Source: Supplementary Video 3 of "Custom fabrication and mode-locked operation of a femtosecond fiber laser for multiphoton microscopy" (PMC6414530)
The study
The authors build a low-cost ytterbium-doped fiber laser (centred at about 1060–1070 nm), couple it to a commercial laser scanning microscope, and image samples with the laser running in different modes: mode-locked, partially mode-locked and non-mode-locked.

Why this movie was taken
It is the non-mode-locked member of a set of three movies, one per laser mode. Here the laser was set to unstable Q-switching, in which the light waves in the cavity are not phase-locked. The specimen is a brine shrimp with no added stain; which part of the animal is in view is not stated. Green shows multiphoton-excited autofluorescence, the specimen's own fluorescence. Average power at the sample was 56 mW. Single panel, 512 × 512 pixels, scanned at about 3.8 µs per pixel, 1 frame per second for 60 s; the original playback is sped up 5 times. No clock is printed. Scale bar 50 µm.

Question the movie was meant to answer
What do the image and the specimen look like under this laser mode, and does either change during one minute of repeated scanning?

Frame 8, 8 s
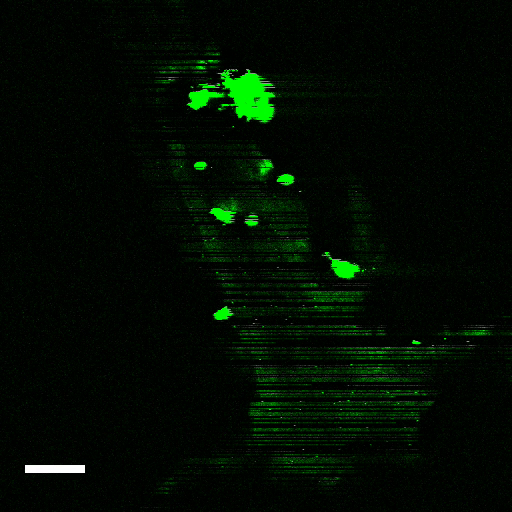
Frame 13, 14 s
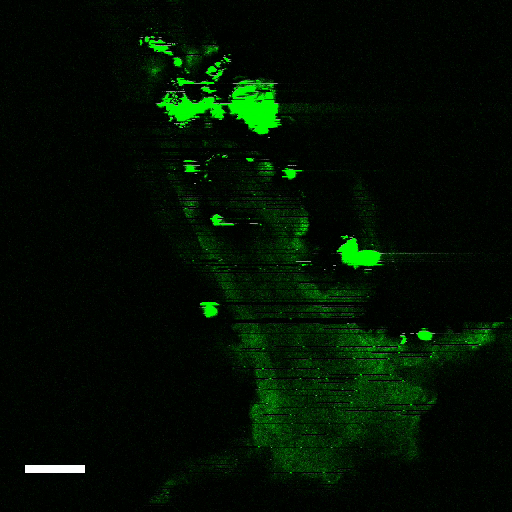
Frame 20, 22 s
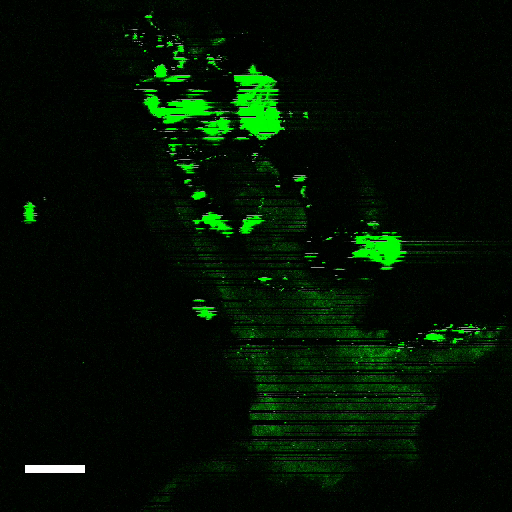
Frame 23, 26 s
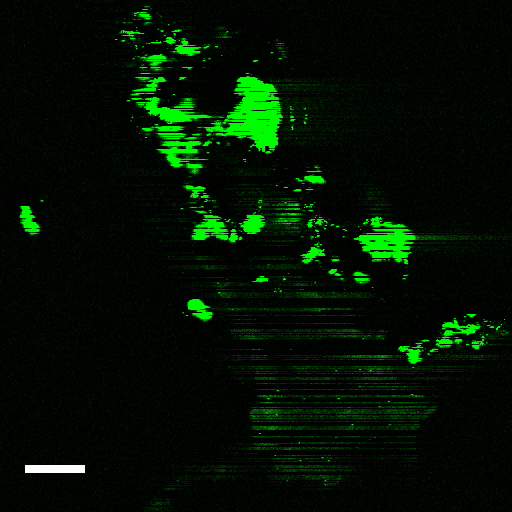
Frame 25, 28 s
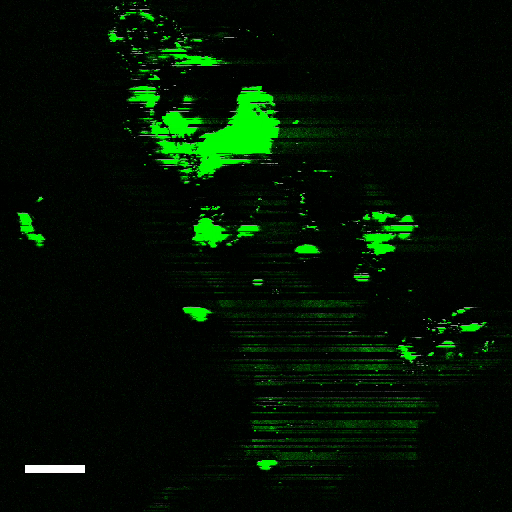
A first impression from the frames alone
Burn surges may coincide with deeper laser dropout, as if missing lines were repaid by stronger bursts. Seen: the sudden enlargement by 8 s, the coalescence at 26-30 s and the surge at 39-41 s fall in heavily striped scans. At 47 s the body glows almost continuously while the main lesion collapses to separate streaks. There are exceptions: the lesion stays large at 37 s and rebuilds at 45 s as dropout eases. Established: in Q-switching, a laser stores gain while output is low and releases it as energetic pulses. Inference: average power could hide the relevant dose, with dropout depth acting as a readout of burst energy. The apparent association comes from a few events and needs a count.

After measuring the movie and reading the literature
Burn marks glow when the body goes dark
In one movie from an unstable laser, burn marks beside a shrimp's body shine most in the same scan lines in which the body's own glow drops out, which largely accounts for frames with more missing lines showing more burn area and gives no clear sign of later make-up bursts.

No pulse record accompanies this movie, so burst energy and the cause of damage remain untested.

The first reader suspected that burns on the brine shrimp surge when more body lines go missing. The count agrees: over frames 2-46 the dropped-row fraction tracks newly saturated area (Spearman 0.60; 0.51 detrended, same frame only). Frame 36, the largest surge, has 85% of rows missing; frame 41, when the lesion collapses, 13%. There is no link in frames 37-47, and raw dropout versus total burn area is not significant.

The proposed reason, stronger bursts repaying missing lines, is not supported. Body rows after a gap are no brighter than usual, whatever the gap length (n=311). Burn brightness does not grow with time spent in a dark stretch (positive in 18 of 36 frames). One result leans the other way: the first lit row after a gap carries somewhat more burn (29 of 39 frames), perhaps because such rows are partly dark.

Instead, the two signals prefer opposite lines. Beside the body, burn pixels are 2.6 times as abundant in dropped rows as in nearby lit rows, and new burn pixels three times, in 38 of 38 frames. A two-row shift removes the effect. More dropped rows therefore mean more rows in which burns shine. Once dropped and lit rows are separated, the detrended link with dropout is no longer significant, although a modest one for new burns is not excluded (0.22, interval -0.09 to 0.47), and raw values stay positive because both rise with time. Solid lesions show only partial gating.

Detector overload is less likely: rows were already dropping before appreciable burns, and burns scanned after the body predict its darkness as well as burns scanned before it.

Some dropped rows contain bright pixels about 130 microseconds apart, probably single Q-switched pulses near 8 kHz. Burns are not brighter in those rows. I infer, without a direct test, that damaged absorbing material glows under low-peak-power light; the paper lists a continuous-wave background, and carbon particles heated by one-photon absorption have been proposed elsewhere (PMC4208781). Energetic pulses may still start the burns.

Only one specimen and one Q-switched movie exist, in saturated compressed video. The two other movies show neither dropouts nor burns. The source paper reports sporadic signal and burst-driven damage, but not this count, the alternation or the dots. For this movie, saturated area partly reports laser state and is not a clean damage meter. A scan-synchronised photodiode and burn emission spectra would decide.

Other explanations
1) Repayment by stronger later bursts (about 10%). For: Q-switch-like dots exist; raw burn per row rises with dropout; the first lit row after a gap carries somewhat more burn than mid-lit rows (3.14 vs 2.34 px, p=0.003, 29 of 39 frames; new 0.82 vs 0.57, 26 of 39), although such rows may be partly dark. Against: body brightness of the first lit row is 0.96 of baseline, independent of gap length (rho 0.002, n=311); burn does not depend on how long the dark run has lasted (mean rho -0.01, positive in 18 of 36 frames; new 0.03, 21 of 36); lit rows are dimmer in striped frames (rho -0.60); dots per dark row fall with dropout (rho -0.58, a check, partly late tissue loss). Dots saturate, so pulse energy is unmeasured.
2) Detector overload darkens the body (about 10%). For: coincidence; tails. Against: 27% of rows are already dark in frames 1-6, before appreciable burns; burns scanned after the body predict its darkness as well as burns scanned before, and row-offset profiles are time-symmetric (left +1 row 0.81, -1 row 0.35; right +1 row 0.20, -1 row 1.00).
3) Shared slow trend (about 5%): contributes to raw values, cannot give the within-frame result.
4) As an addition to gating (about 30%): energetic pulses in dark rows create damage while low-peak light displays it. Not separable here.

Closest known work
Nearest: PMC6414530 (opened), same movie; ascribes damage to peak-power bursts. New here: burns and body fluorescence prefer opposite scan lines, plus the regularly spaced dots. PMC4208781 (opened, parts): multiphoton damage raises fluorescence and forms carbon particles that may heat by one-photon absorption; similar lesion chemistry proposed, without laser-state switching. PMC7467930 (opened, passages): Q-switched bunches at a couple of tens of kHz precede stable mode-locking; laser only, no imaging. PMC12714703 (opened, passages): nanosecond fiber-laser microscopy, thermal versus peak-power trade-off; no dropouts. Ten searches allowed, nine used; none returned a direct match.

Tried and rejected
Brightness rebound after gaps: none. Burn growing with time into a dark run: none. Mid-row lit-to-dark excess (393 vs 62), which suggested tissue back-reflection, sits at one column step where upper rows leave the body; the four interior steps are nearer balance (109 vs 81 in frames 7-22). Because the first body window included that edge, the main test was repeated with a window inside the tissue and became cleaner (35-37 of 38 to 38 of 38, both sides pooled). White pixels look like colour subsampling, so luma was used. Frames 49-60 have no usable body signal.

